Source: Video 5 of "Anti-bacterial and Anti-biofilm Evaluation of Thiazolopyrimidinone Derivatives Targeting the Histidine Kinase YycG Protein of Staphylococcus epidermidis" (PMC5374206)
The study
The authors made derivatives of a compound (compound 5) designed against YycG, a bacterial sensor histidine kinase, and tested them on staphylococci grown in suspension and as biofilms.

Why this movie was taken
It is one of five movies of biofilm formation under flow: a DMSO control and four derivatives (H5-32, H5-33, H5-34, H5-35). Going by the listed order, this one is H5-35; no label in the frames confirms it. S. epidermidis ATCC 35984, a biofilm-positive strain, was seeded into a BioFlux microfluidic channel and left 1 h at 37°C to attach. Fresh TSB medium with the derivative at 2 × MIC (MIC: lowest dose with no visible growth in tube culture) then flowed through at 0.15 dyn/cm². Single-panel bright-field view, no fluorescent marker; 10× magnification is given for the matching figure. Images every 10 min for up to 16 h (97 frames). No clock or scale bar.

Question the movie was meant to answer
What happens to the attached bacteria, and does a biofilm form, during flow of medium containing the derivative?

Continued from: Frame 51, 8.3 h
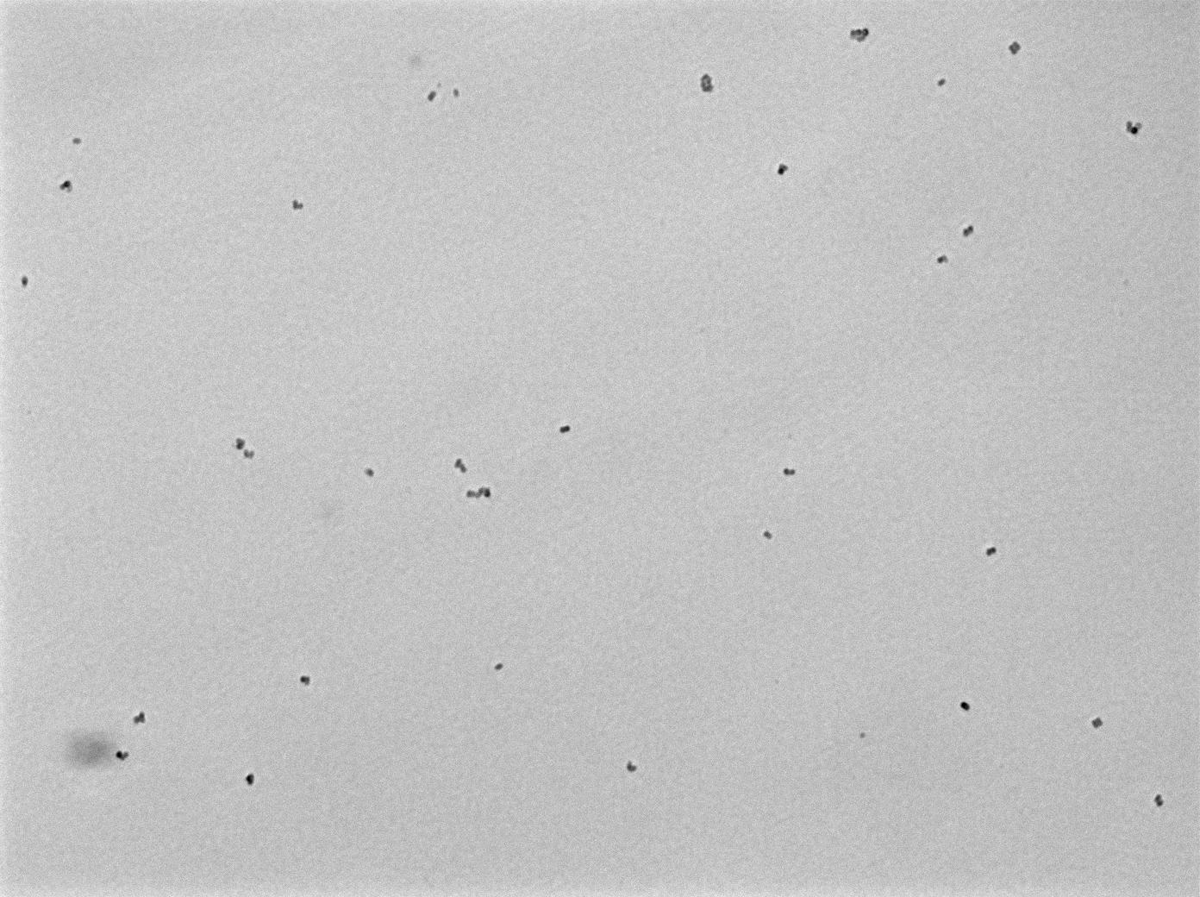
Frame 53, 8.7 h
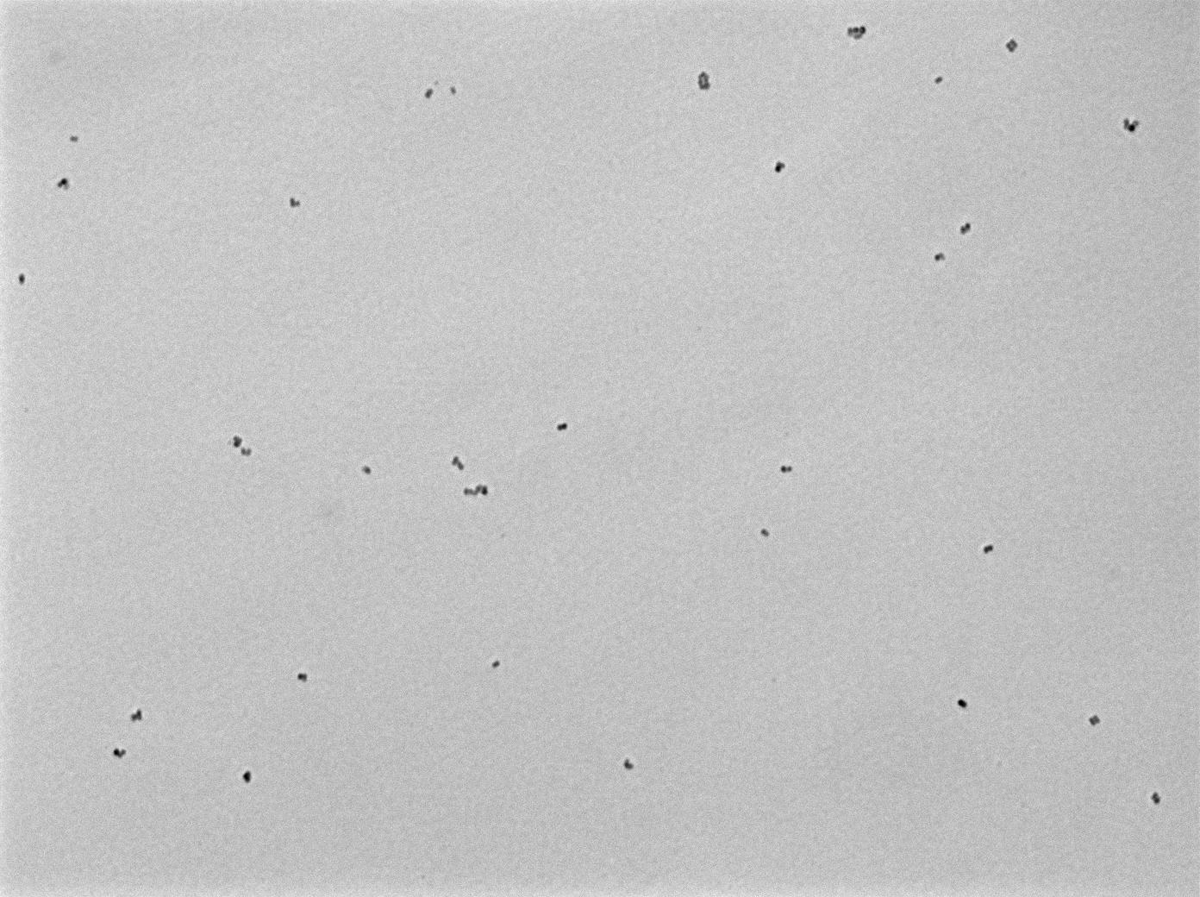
The founders hold their places and do not grow: all of the roughly 30 attached units are still present after these 20 minutes, and no pair, tetrad or chain gains or loses a visible cell. The tetrad that slipped earlier keeps its diamond shape, so its new grip has held.

The large blurred body was gone ten minutes after it appeared and left the neighbouring cells undisturbed, which supports my reading of it as passing material rather than a microcolony. Small coccus-sized specks also come and go. One in the lower field disappears, while others, including one beside a dark unit near the lower left, appear at 8.5 h and are gone by 8.7 h. If these are cells, the surface is gaining no more by recruitment than by division. That need not be a drug effect: the founders had an hour to settle, whereas newcomers must bind under flow, to a surface probably coated by medium proteins.

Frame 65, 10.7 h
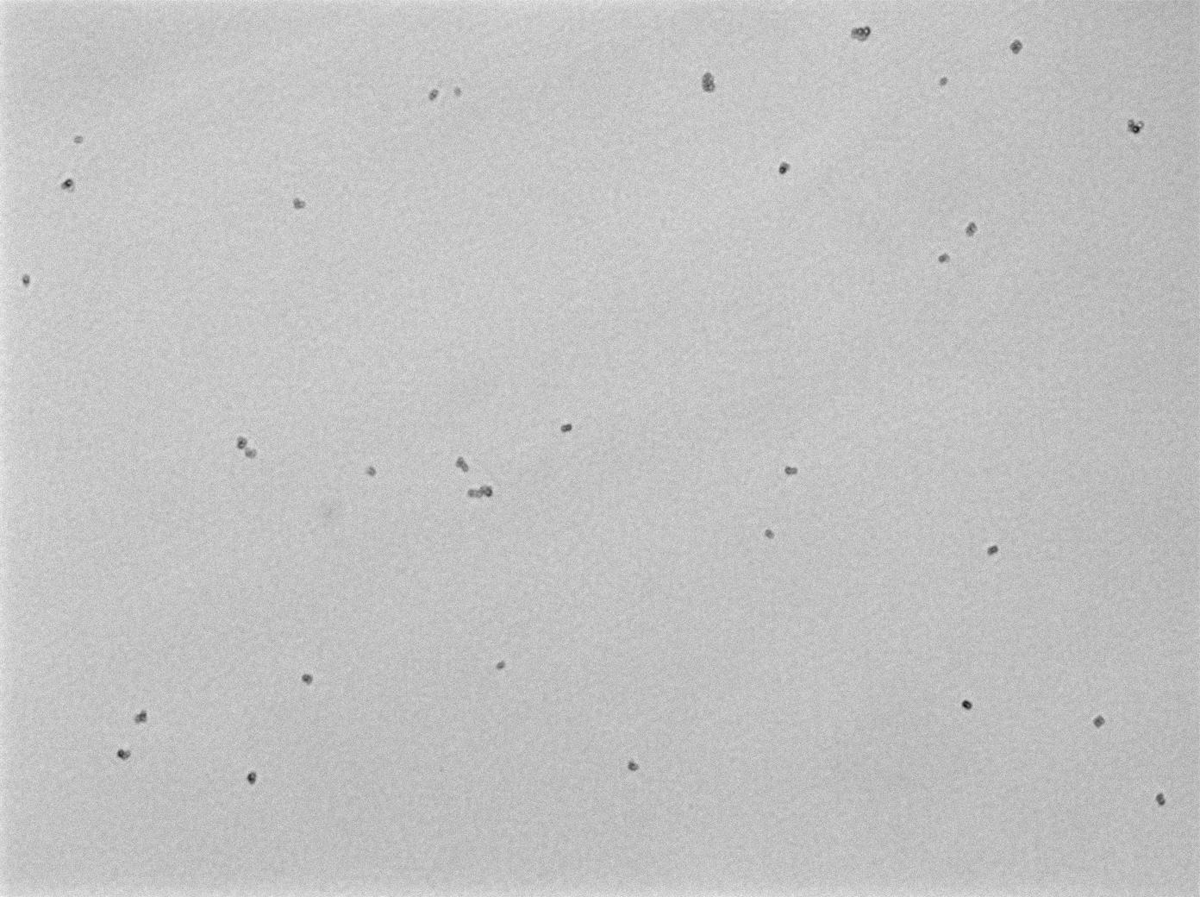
The founders remain arrested and no longer detach: all of the roughly 30 units stay attached through these two hours, and no pair, tetrad or chain visibly gains or loses a cell. The shedding of partners seen up to 8.2 h has paused, so the bonds left, both to the surface and between cocci, withstand this weak shear.

This stillness also weakens the idea that founders keep dividing while flow removes their daughters, because dividing groups should at times be caught with an extra cell, and none is. Sustained arrest or death with walls intact fits better, and bright field cannot separate the two. Either would be compatible with blocked YycG signalling, but neither identifies it.

Cells gradually become paler, with ring-like outlines, across the whole field at once, which is more likely focus drift than lysis. The pale rings I considered emptied walls at 0.7 h are therefore weak evidence for cell death.

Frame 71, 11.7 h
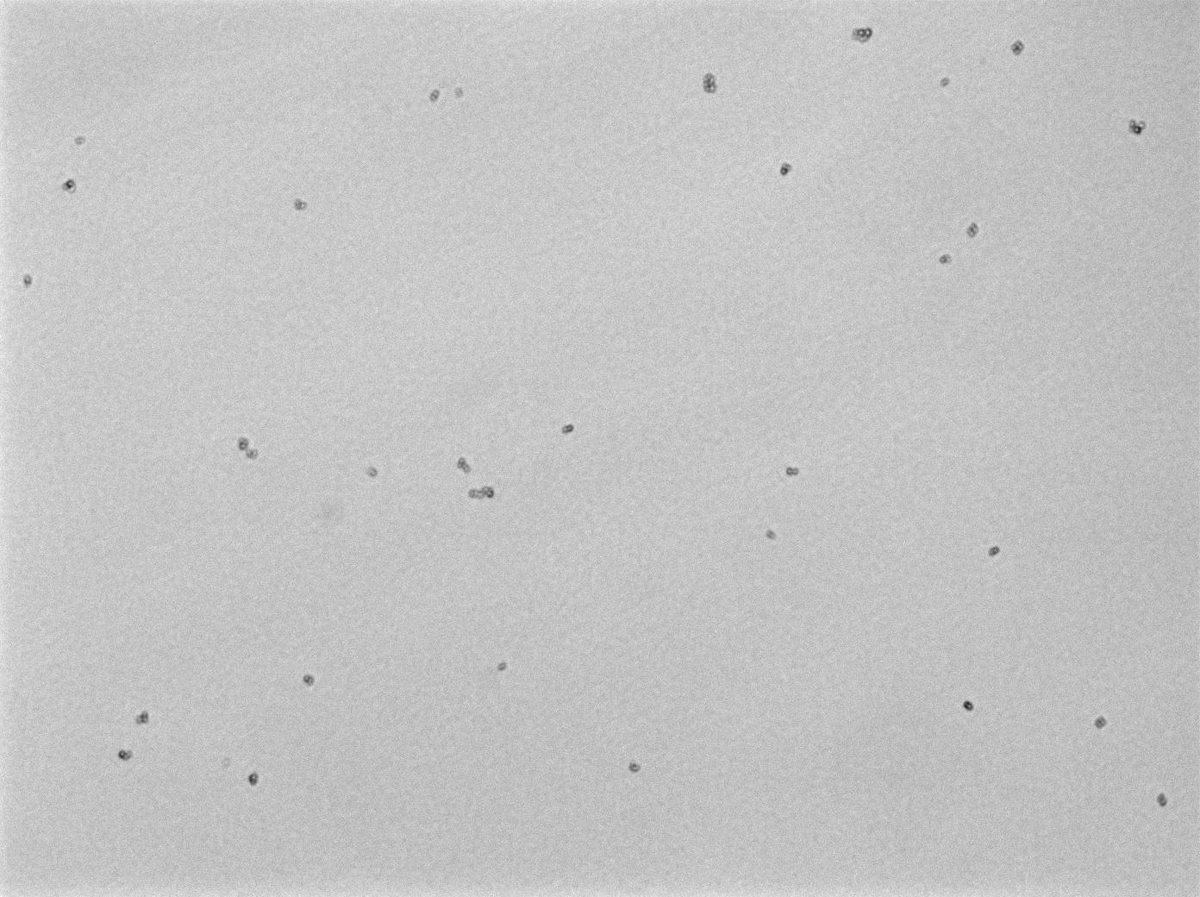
The founders remain arrested and attached: all of the roughly 30 units persist through this hour, and none visibly gains, loses or shifts a cell. Both diamond-shaped tetrads keep their four cocci. Attached groups have now gone about 3.5 h without a clear loss, but such stability need not mean living cells, because adhesins and walls already in place can hold a dead coccus under weak shear.

The cells also show no progressive lysis or obvious swelling. In S. aureus, depleting the YycG/YycF (WalKR) pathway stops growth and leaves thick walls and misplaced septa (PMC3046168), but in S. epidermidis, silencing yycF enlarges and distorts cells and lets some leak their contents (PMC5405149). Intact-looking, non-growing cocci are therefore compatible with such a block without being its signature, and fine septal or envelope damage would be too small to see here. Other growth-stopping mechanisms could look the same.

Recruitment still fails. A faint speck beside the two upper-right units at 11.5 h is gone ten minutes later. A pale ring near the lower-left cells appears only at 11.7 h; it could be a newly arrived coccus or an empty wall, and whether it holds is not yet known.

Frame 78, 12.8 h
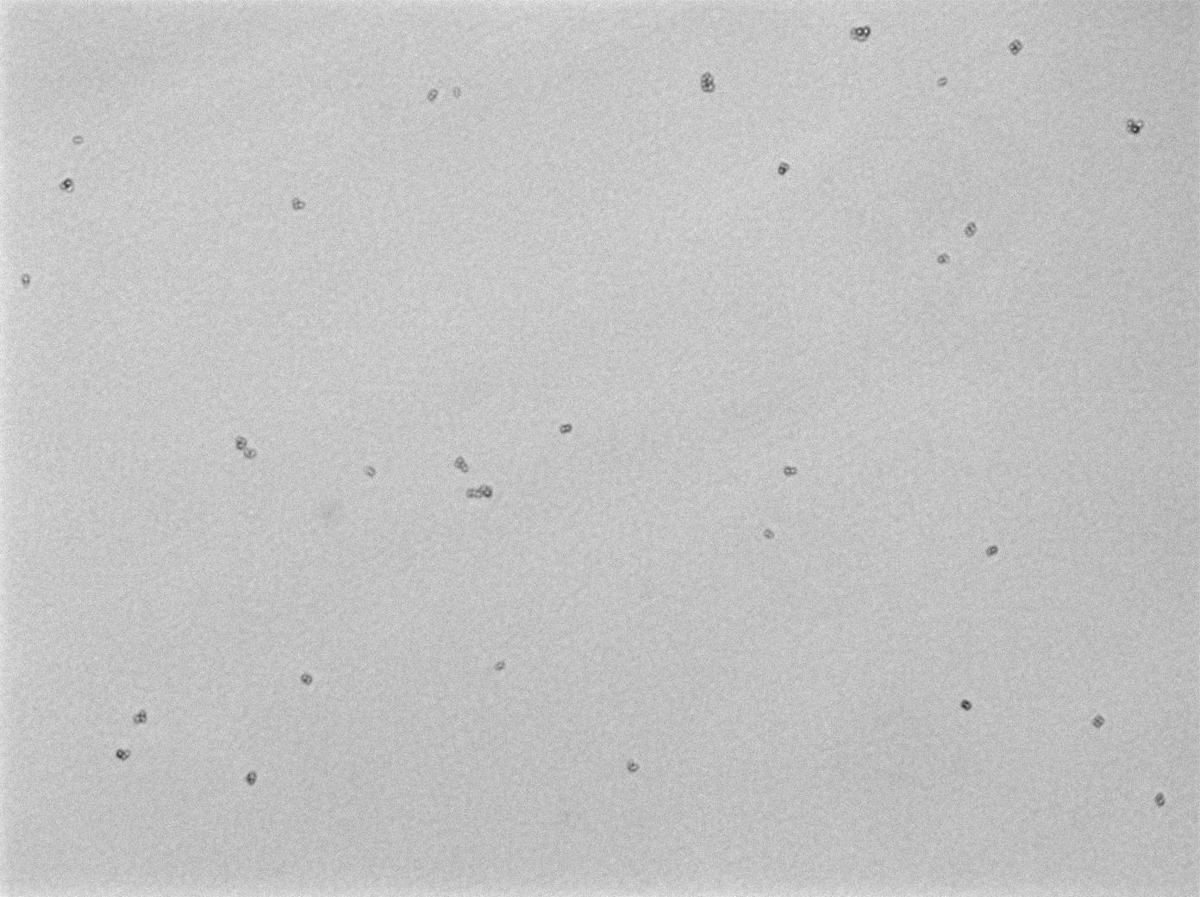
The founders remain growth-arrested and attached: all of the roughly 30 units persist through this 1.2 h, and no pair, tetrad or chain visibly gains or loses a cell. The pale ring near the lower-left cells was gone within ten minutes, so it was a coccus or empty wall that never took hold, and recruitment still adds nothing to the surface.

No founder escapes the arrest late. Flow keeps renewing the medium, so the derivative is probably not depleted around the cells, and these sparse cocci have no visible biofilm layer to shelter them. That may be why a dose set on suspended cells appears to hold attached ones too. The absence of resistant outgrowth says little, because a few dozen founders are unlikely to include a mutant. Dead and dormant cocci would look alike here; switching to drug-free medium would show whether any can resume division.

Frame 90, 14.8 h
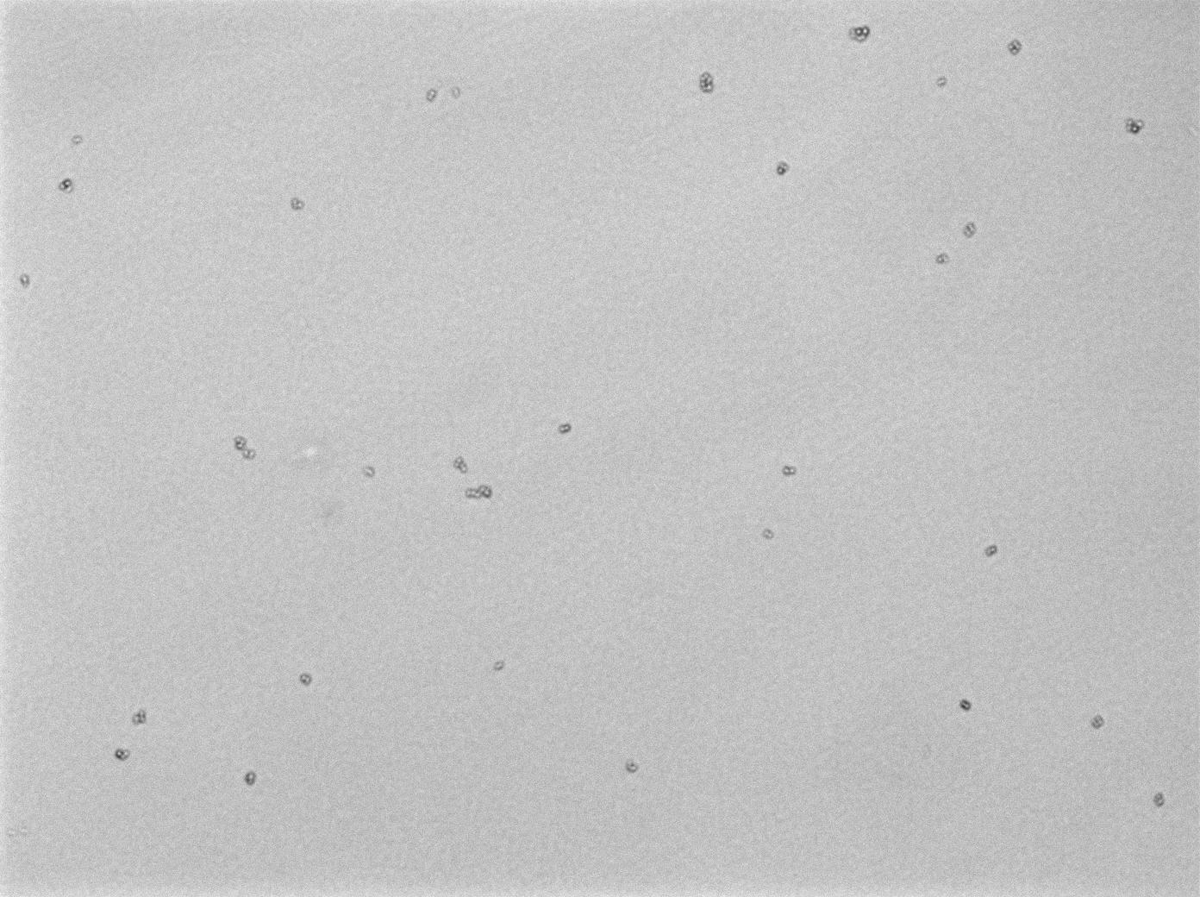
The founders stay growth-arrested and attached: all of the roughly 30 units persist through these two hours, and no pair, tetrad or chain visibly gains or loses a cell. Attached groups have now gone more than six hours without a clear loss, so the remaining bonds easily withstand this shear.

The cocci also keep their outlines without visible lysis. In other S. epidermidis work, the autolysin AtlE mediates release of the extracellular DNA that helps a biofilm accumulate. These founders make no visible daughters, so the biofilm stalls at attachment whatever DNA they release. Low autolysin activity would fit blocked YycG signalling, since silencing yycF in S. epidermidis reduced autolysis, but the same silencing did not change extracellular DNA release (PMC5405149). A shortage of DNA therefore does not follow from that target, and neither autolysis nor DNA is measured here.

Faint specks, some bright and out of focus, appear beside the founders at 14.2 and 14.8 h; the earlier ones are gone by the next view, so they are probably passing material, and recruitment still adds no lasting cells.

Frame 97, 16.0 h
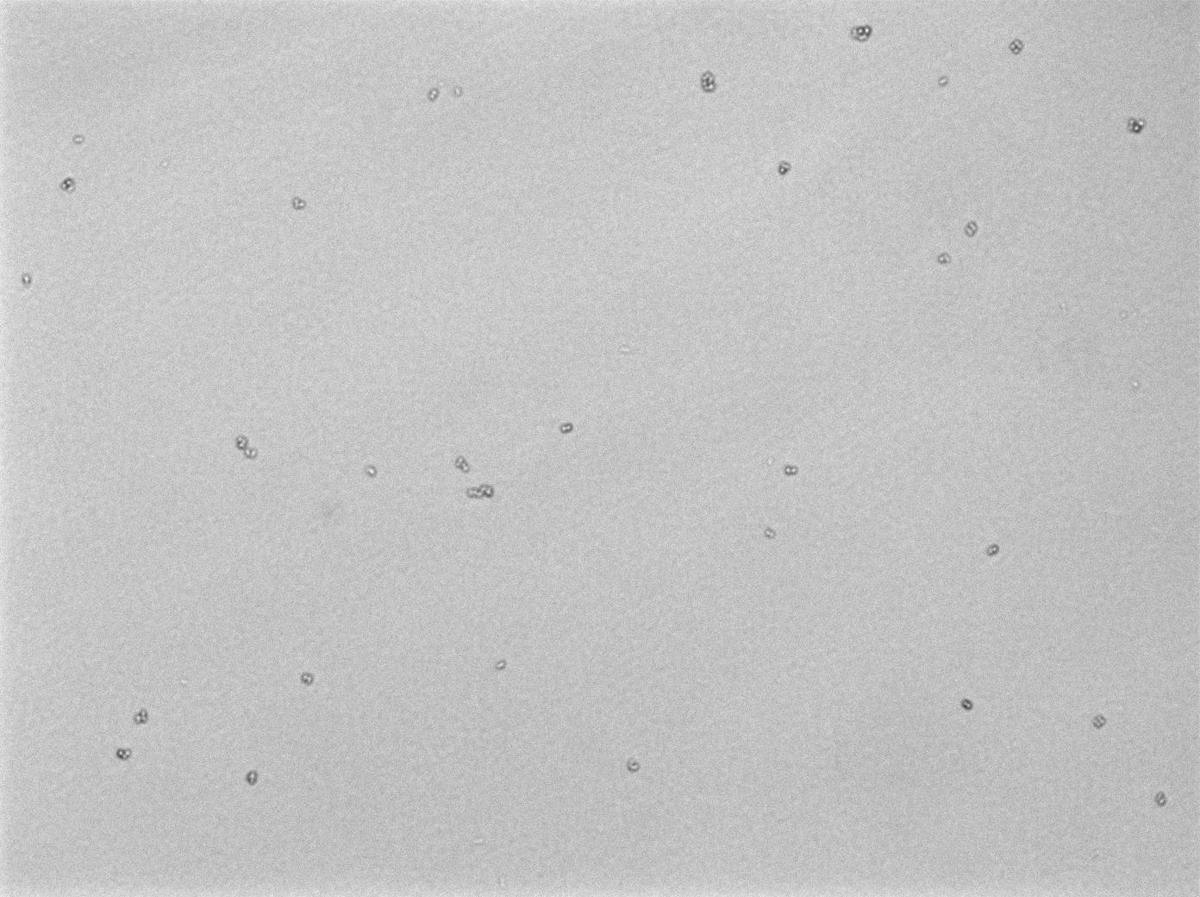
The founders finish the 16 h run growth-arrested and still attached. All of the roughly 30 units persist through this last 1.2 h, and no pair, tetrad or chain gains or loses a visible cell. From some fifty founders, about a third to two fifths were lost, mostly early, and none built a microcolony, so the biofilm never passed attachment.

The remaining cocci keep their grip, so the derivative does not simply strip bound cells. It more likely prevents accumulation by stopping division, as expected above the MIC, than by a separate action on matrix. YycG inhibition fits, but this movie cannot separate it from other growth blocks, nor dead cells from dormant ones.

Several pale specks, most smaller and fainter than a coccus, lie on bare surface at 16.0 h, many of them new. Sharper focus, particles or shed wall fragments could explain them. They are not daughters budding from founders, and whether any would hold is unknown.

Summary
Staphylococci build a biofilm in steps: cocci attach, divide in place, and bind their daughters together with PIA, proteins and DNA. Here *S. epidermidis* founders, mostly pairs and small groups, had attached at 0.0 h but never passed that first step. Flow stripped about eight of some fifty units by 0.2 h, probably the most loosely held. Slower losses of whole units followed until about 6 h. Some groups also lost members, the last clear case between 7.8 and 8.2 h, which suggests weak cohesion between neighbours. The roughly 30 remaining units then stayed attached to 16.0 h, with no clear further loss. A few founders slipped or pivoted and gripped again.

No founder clearly gained cells at any time, newcomers did not hold, and no widespread lysis appeared. At matched focus the surviving groups covered about the same area at 12.8 h as at 0.0 h. Blocked YycG signalling, which should reduce wall remodelling, could explain arrested division, but the movie does not show this mechanism.

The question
No biofilm forms. About a third to two fifths of the founders leave, mostly early, and the rest stay attached without visible growth. The movie answers this part clearly: 0.0 h against 1.7 h shows the early losses, and 8.3, 11.7 and 16.0 h show the same small groups persisting without microcolonies.

The DMSO control movie makes a treatment effect likely. There, founders form multicellular clumps by 1.7 h, one pair of neighbouring microcolonies doubles in projected area about every 70 minutes up to 5 h, and a dense mass fills most of the field by 16 h. Early wash-off is not specific to the drug: about a quarter of control founders leave or shift in the first ten minutes, against about 15% of the tracked units here. The other three derivative movies also form no biofilm. One field per condition cannot show variation between channels, the derivative's identity comes from listed order, and bright field cannot tell dead from dormant cells or identify YycG as the target.

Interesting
1. Partners often left while their neighbours held, as in the lower-right chain by 5.0 h and the corner group by 8.2 h, whereas some control groups grew into cohesive microcolonies. Cell-to-cell bonds may be weak because arrested cells made little matrix. A YycG block alone need not cause that, since silencing *yycF* in *S. epidermidis* raised PIA about fivefold (PMC5405149). Low to moderate confidence; stain PIA and extracellular DNA, and compare an *ica* mutant.

2. Losses ceased after about 8.2 h although flow continued. Either weak binders had all been removed, or bonds strengthened without growth. The plateau is clear, its cause is not. A stepwise shear increase at 1, 8 and 16 h, with live and killed cells, would separate these; viability staining and drug-free washout would show whether survivors are dormant.

3. Two tetrads kept four cocci together from when they were clearly resolved, around 5 h (one already looked four-lobed at 0.7 h), to 16.0 h, one even after slipping. Low wall-hydrolase activity could prevent separation, and depleting this pathway in *S. aureus* does impair it (PMC3046168), but arrested cells may simply stay joined. Low confidence; compare a growth inhibitor with another target, measure hydrolases by zymography, and add purified AtlE.

